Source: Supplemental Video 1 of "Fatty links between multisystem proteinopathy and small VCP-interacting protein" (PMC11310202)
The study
VCP (valosin-containing protein) is an ATPase whose many co-factors deploy it to different jobs in the cell; mutations in it cause multisystem proteinopathy. SVIP (small VCP-interacting protein) is a small protein that binds VCP. The authors express tagged VCP and SVIP, normal or mutated, in cultured cells and ask whether fatty acids attached to SVIP's N-terminus matter for where the two proteins go and for cell health.

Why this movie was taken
It is the live view of normal VCP together with normal SVIP, for comparison with films using an SVIP mutant (G2A). Living HEK293T cells (human) were transfected with WT-VCP-GFP and WT-SVIP-mCherry and filmed about 18 h after transfection. Only the green channel is shown, in one panel: green is VCP-GFP. SVIP-mCherry is present but not displayed here; the red channel and the merge are separate movies. 61 frames; the time between frames is not stated and no clock is printed. Scale bar 10 µm.

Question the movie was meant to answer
Where in the living cell is VCP found when normal SVIP is co-expressed, and does this change over time?

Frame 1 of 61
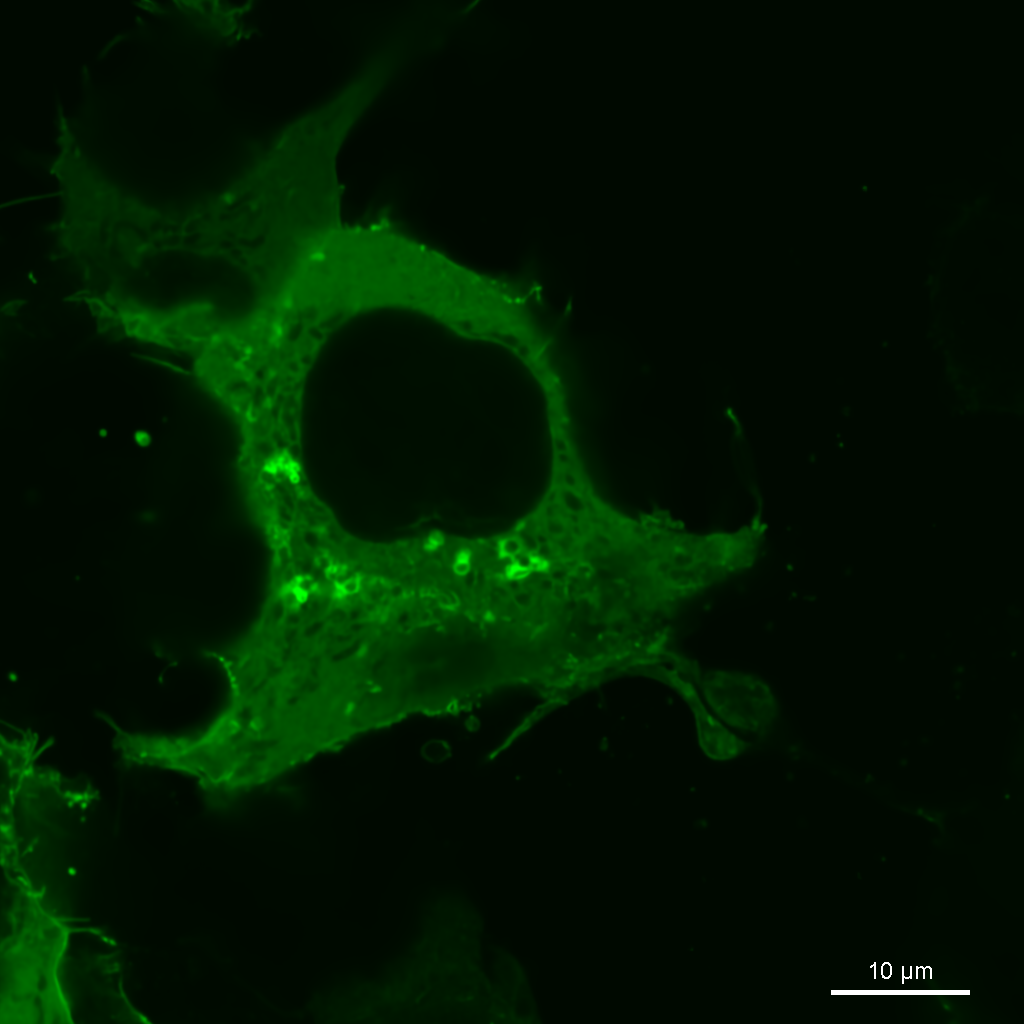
VCP is a hexameric ATPase that pulls ubiquitinated proteins out of membranes and complexes, and its co-factors decide where it works. SVIP is one that can bring VCP to membranes: in other work it is myristoylated on glycine 2, the residue lost in G2A, and in HeLa cells extra SVIP moves VCP to juxtanuclear vacuoles, the plasma membrane and surface spines (PMC3164199). The film asks where VCP-GFP settles when normal SVIP is present, and whether that holds.

In the central HEK293T cell, VCP occupies two pools. One is soluble, filling the cytosol but leaving many small round or elongated gaps where organelles, probably mitochondria and vesicles, exclude it. The other is concentrated on membranes: VCP coats clustered vesicles beside the nucleus, several resolved as rings about 1–2 µm across with dim lumens, so it sits on their surface rather than inside. The companion film of SVIP-mCherry in this same cell shows SVIP on the same rings. Their size and perinuclear position suggest late endosomes or lysosomes, though no organelle marker is shown. VCP also brightens along parts of the cell edge and thin protrusions, which fits plasma-membrane recruitment, although folded membrane could add to this.

The large lobed nucleus is nearly empty of VCP-GFP, although endogenous VCP is usually found in nuclei too. Membrane-anchored SVIP is probably not what keeps it out: nuclei are just as empty in the companion G2A film, and SVIP-mCherry itself enters this nucleus. The GFP tag on a large hexamer, or overexpression, is a likelier cause.

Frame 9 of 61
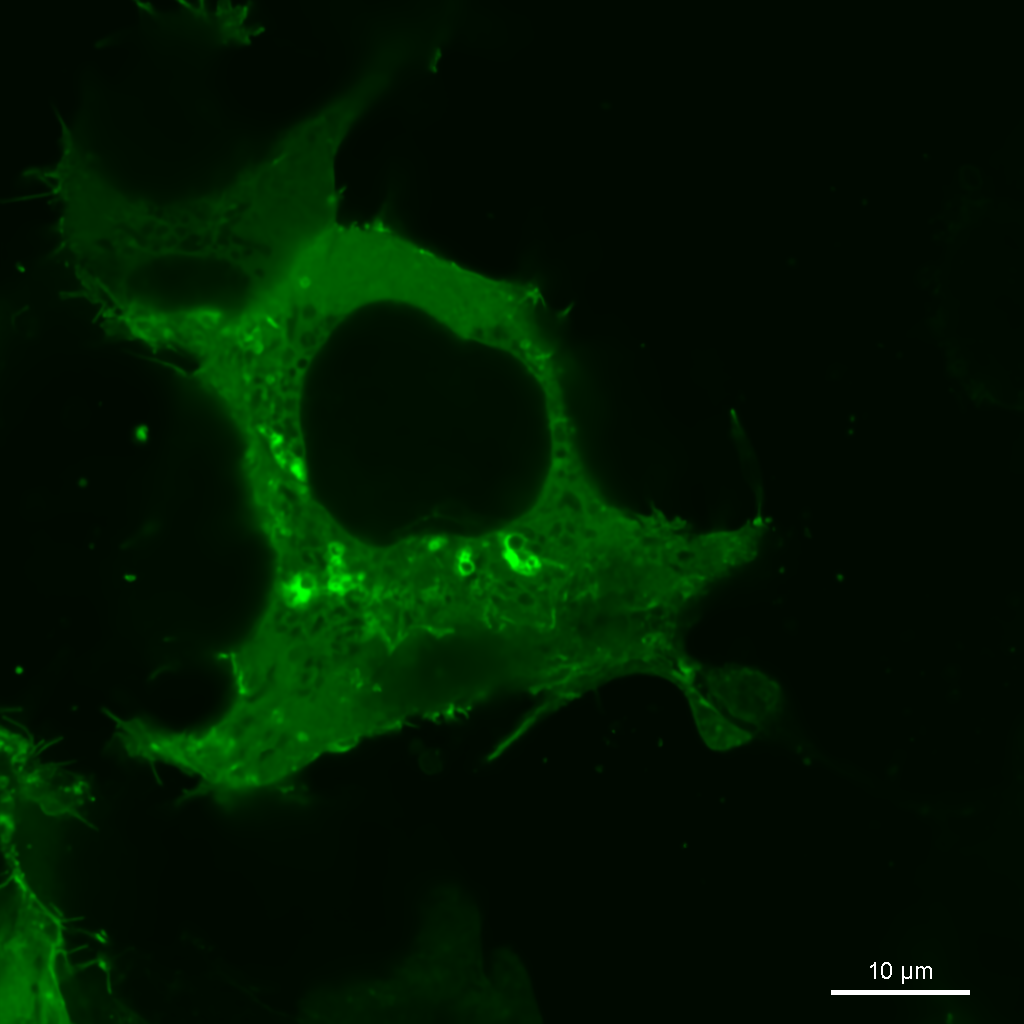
VCP stays on the same membranes while those membranes move and change shape, so its coat travels with the organelles. The vesicle cluster flanking the nucleus loosens from a compact clump into a short file along the nuclear edge. The group beneath the nucleus, at first several separate rings, packs closer around one prominent ring. This is probably motor-driven jostling and docking of endolysosomes; fusion is possible, but vesicles shifting through the optical section could look the same.

VCP also marks thin, curved tubules, now clearer in the cytoplasm below the nucleus, and one appears to lead off the regrouped cluster. Endosomes and lysosomes are known to tubulate when sorting or recycling membrane, so VCP may follow that membrane, but these tubules' identity and connection to the rings are unproven.

At the cell edge, VCP-rich filopodia-like protrusions keep remodelling. The nucleus remains nearly empty of VCP and the cytosolic pool looks steady, so there is no visible shift between compartments.

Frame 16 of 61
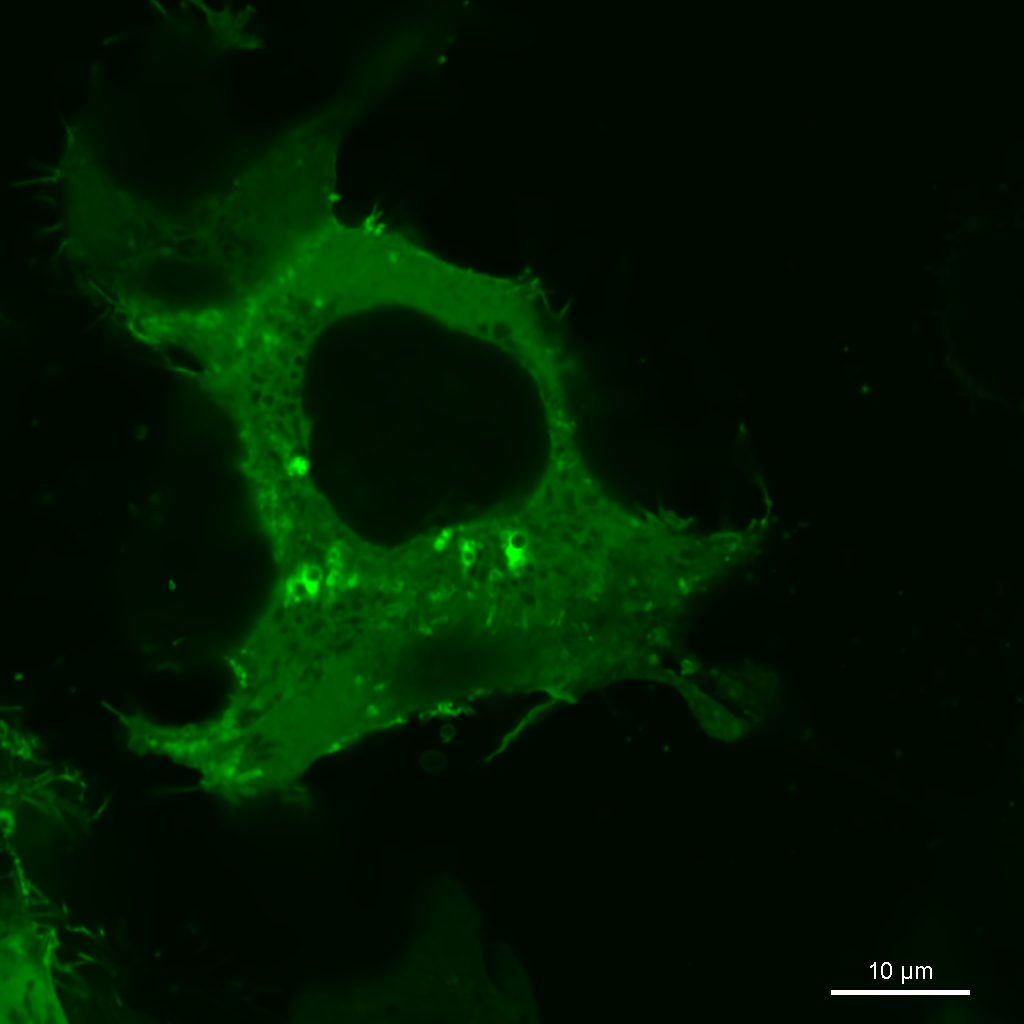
VCP keeps its hold on the perinuclear vesicles while the set of vesicles beside the nucleus thins out. That group first draws back into a clump, then loosens; a smaller VCP-positive body appears just below it, and soon a single compact spot remains against the nuclear edge. Dispersal along microtubules is probably part of this, but fusion or vesicles leaving the optical section could also reduce their number. In the group farther below, rings with dark lumens become clearer within what had looked like a solid mass, supporting a surface coat. The prominent ring under the nucleus persists, with VCP-rich material packed against its lower side.

The long curved tubules give way to short rods and dots. They may have broken up or retracted, but a slight focus change could do the same, and some may be folds of the cell's lower surface rather than endosomal tubules.

VCP still fills the cytosol and remains scarce in the nucleus, so its overall distribution holds.

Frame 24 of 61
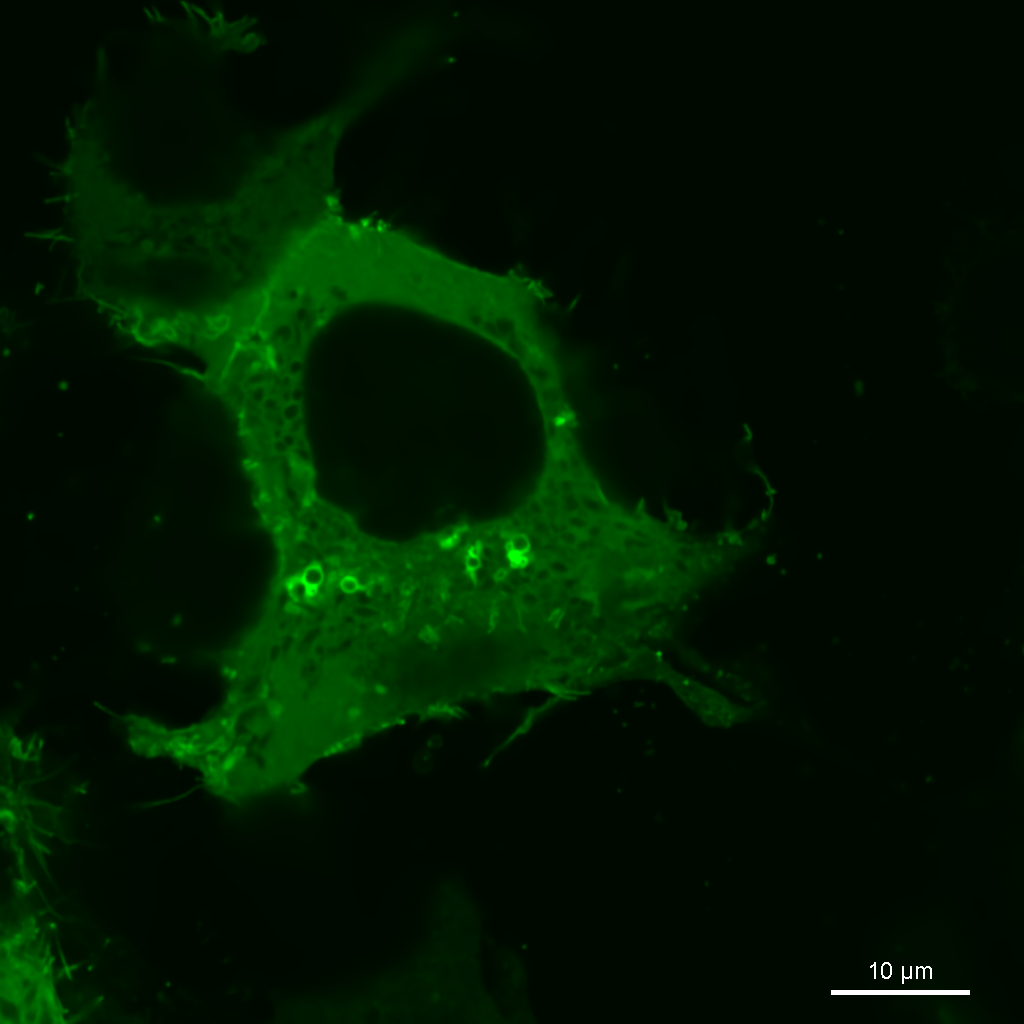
VCP remains on the surface of discrete perinuclear vesicles as those vesicles are rearranged individually. The compact spot left against the nuclear edge fades over several frames and is gone by now. Meanwhile, the small, poorly resolved bodies beside the lower group give way to a separate ring with a short bright tail, and a spot gradually brightens on the opposite flank of the nucleus. Because the loss is gradual, the vesicle probably drifted out of the optical section or moved along the nucleus; VCP release from its membrane would look similar, and nothing shows that it became either newly bright structure.

The established rings keep their sharp rims and dim lumens, so the coat outlasts this movement. The tail on the new ring could be a tubule or a docked small vesicle. Thin VCP-positive lines also reappear in the cytoplasm, including near the neighbouring cell, weakening the idea that the earlier tubules were permanently lost.

VCP's split between cytosol and membranes, with little in the nucleus, is unchanged.

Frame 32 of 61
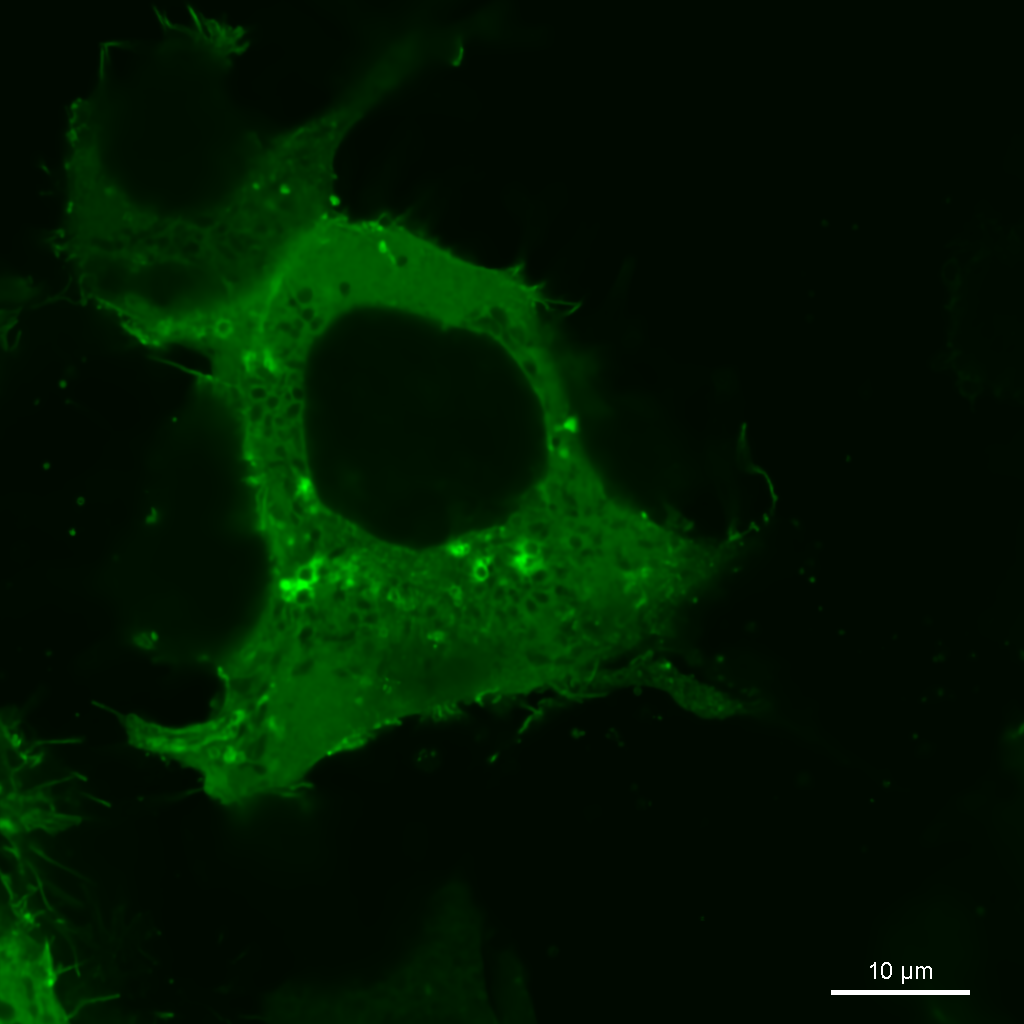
VCP's coat proves durable while the vesicles beneath it keep regrouping. At the nuclear edge where the compact spot had faded, a VCP-positive body gradually brightens again and is conspicuous by now. This favours the earlier reading that a vesicle drifted out of the optical section, although a different vesicle arriving or fresh VCP recruitment could look the same.

In the nearby lower group, the separate ring loses its tail and blinks in and out: it blurs at frame 26, is gone by frame 29, stands out as a crisp ring in the same place at frame 30, and is lost again. A coat that returns complete within one frame fits a vesicle bobbing through the optical section better than VCP leaving and rebinding. Two adjoining rings stay sharp for several frames, then give way quite abruptly to an irregular, bright chain. The prominent ring under the nucleus is masked, reappears, and then becomes a lumpy mass, while a small ring beside it grows clearer. Rings tilting, docking or shifting in depth probably explain this; collapse or fusion cannot be excluded.

Most thin lines in the lower cytoplasm are replaced by dots and small rings, and a long protrusion below the cell shortens and breaks up. The soluble VCP pool stays steady and the nucleus nearly empty, so VCP's overall distribution still holds.

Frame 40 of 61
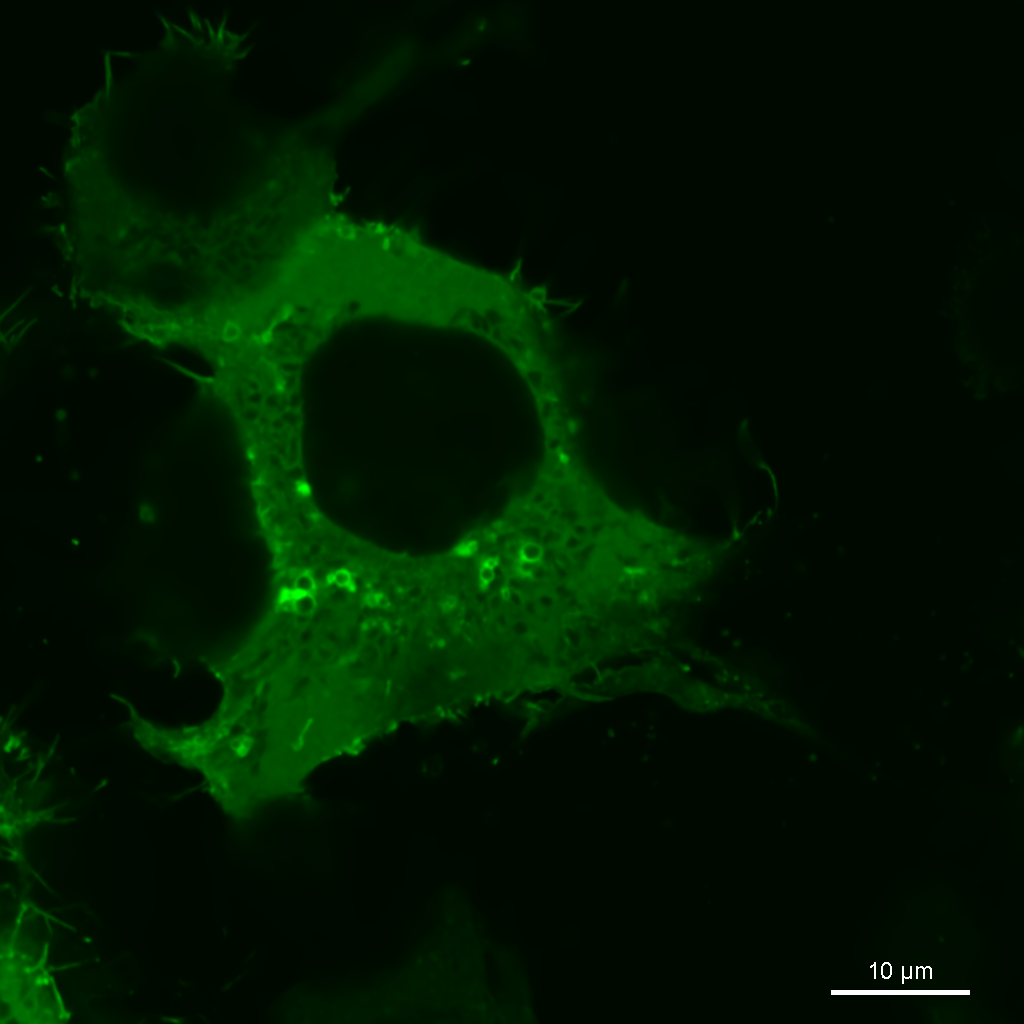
VCP's coat on the larger vesicles survives their regrouping, because rings re-emerge from masses that had looked solid. In the lower group beside the nucleus, the irregular chain resolves over a few frames into two stacked rings with dark lumens, pressed against a compact VCP-rich body. The lumpy mass under the nucleus opens more gradually into a single sharp ring. This weakens the earlier idea that these rings had collapsed or fused, and favours intact vesicles that had tilted, crowded or shifted in depth. The compact body could be small docked vesicles or a vesicle seen edge-on.

A ring with bright material on its rim becomes distinct between the two groups, within about 1 µm of where the blinking ring had been, so it may be that vesicle back in the section. The spot on the far flank of the nucleus fades, while the body that returned to the near nuclear edge stays put and tightens, perhaps held there for now. In the last two frames a VCP-positive rod 2–3 µm long appears near the cell's lower corner and shifts 2–3 µm inward between them, a step that fits a tubular carrier moving along a microtubule, though no track is labelled.

The cytosolic pool and the nearly empty nucleus do not change, so vesicles rearrange without VCP visibly redistributing.

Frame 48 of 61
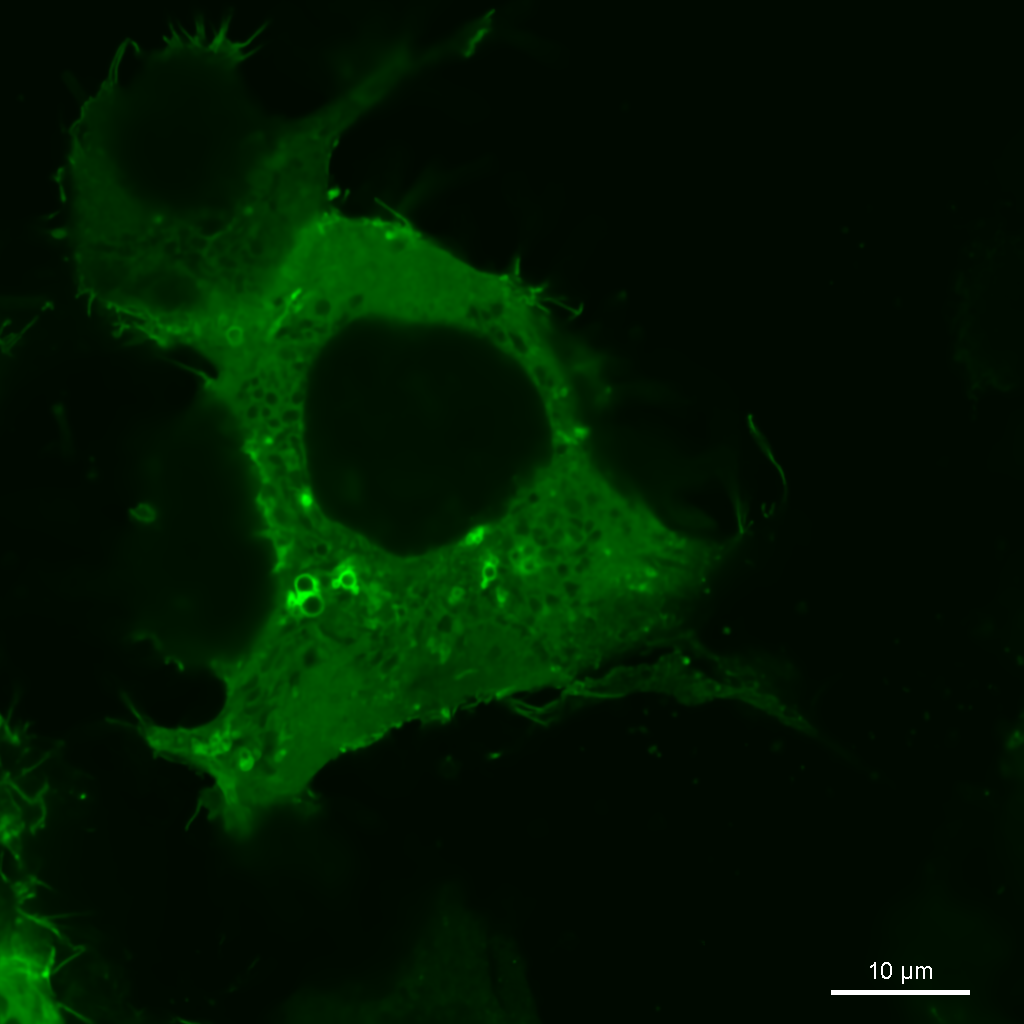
VCP forms a continuous shell around two vesicles that stay pressed together without merging. In the lower group beside the nucleus, their rims sharpen and their lumens darken, while the compact VCP-rich body against them shrinks within a few frames. Both rings stay about 1.5 µm from rim to rim, so this is not swelling; more probably the vesicles' equators have come fully into the optical section. Lasting contact without a shared lumen suggests docking or tethering rather than full fusion. The small body may have dispersed, changed depth or merged with a neighbour.

By contrast, the sharp ring under the nucleus gives way early and abruptly to a dim cluster of small rings. Nearby rings stay crisp, so this is local: probably that vesicle moved in depth, though VCP release or fragmentation remains possible. A rod resembling the one in the lower cytoplasm lies 4–5 µm farther inward a frame later and is gone at the next. If it is the same carrier, it is travelling fast for this film while the large vesicles barely move. A spot on the far flank of the nucleus brightens midway.

The body at the near nuclear edge stays in place, and VCP's split between cytosol and membranes, with little in the nucleus, is unchanged.

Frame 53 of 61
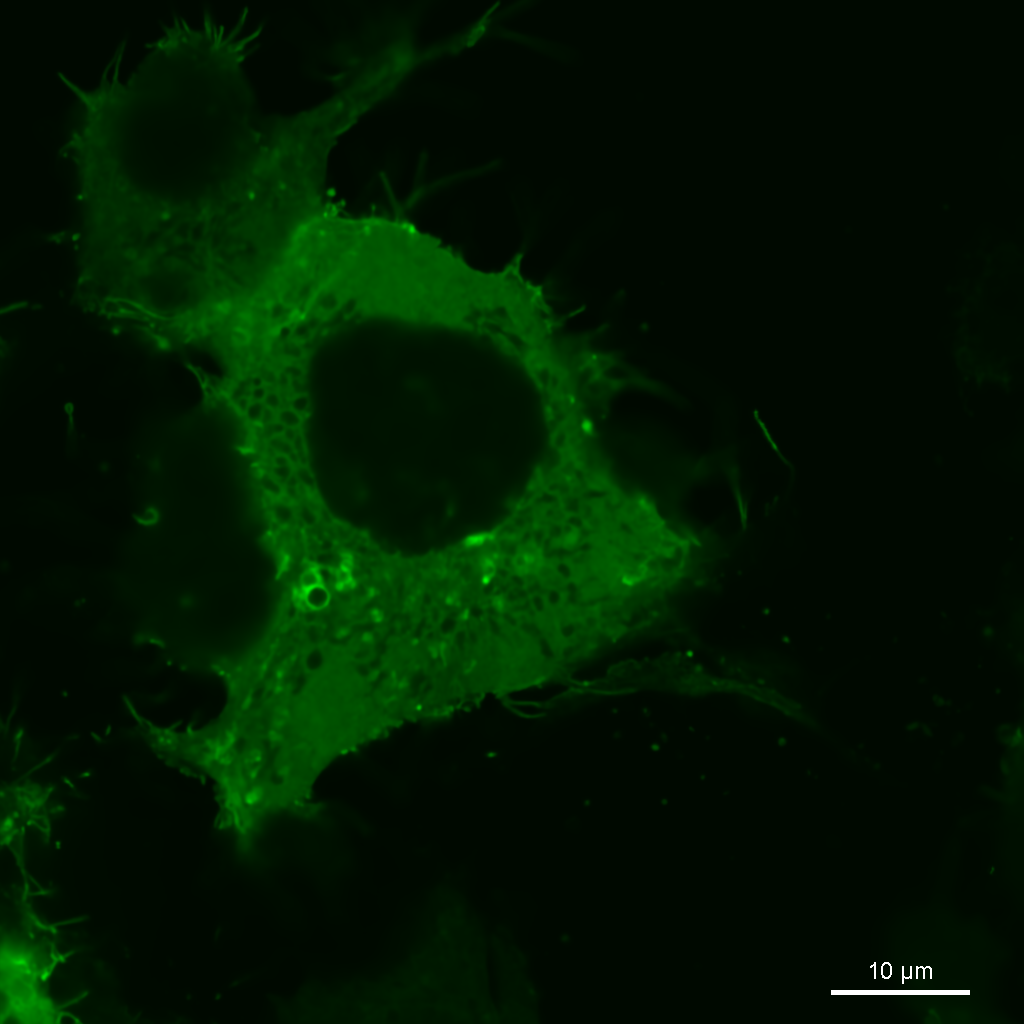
VCP's coat persists on one of the two paired vesicles while its partner becomes harder to resolve. The lower ring keeps a complete rim and a dark lumen, but the upper one dims and loses definition late in the interval. The pair still shows no sign of a shared lumen, so docking remains the better reading. The ring between the groups stays crisp for the first few frames, then breaks into dim small rings late.

The body at the near nuclear edge fades over about three frames and is gone, so any hold on it there was temporary, or it left the section. A second VCP-rich body under the nucleus stays but flattens. Altogether, the area of brightly coated membrane around the nucleus falls by about 40%, the clearest drop so far.

Meanwhile, elongated gaps, probably mitochondria, become clearer through the lower cytoplasm, and the cell's far margin sharpens around a bright, hooked structure that may be ruffled membrane. Such widespread changes suggest the cell is shifting through the optical section, so the fading vesicles need not have lost VCP. In the companion film SVIP dims on these membranes in step, so VCP is not selectively leaving membrane that keeps SVIP. Cytosolic VCP remains steady, with no rise that would show a large release, and the nucleus stays nearly empty.

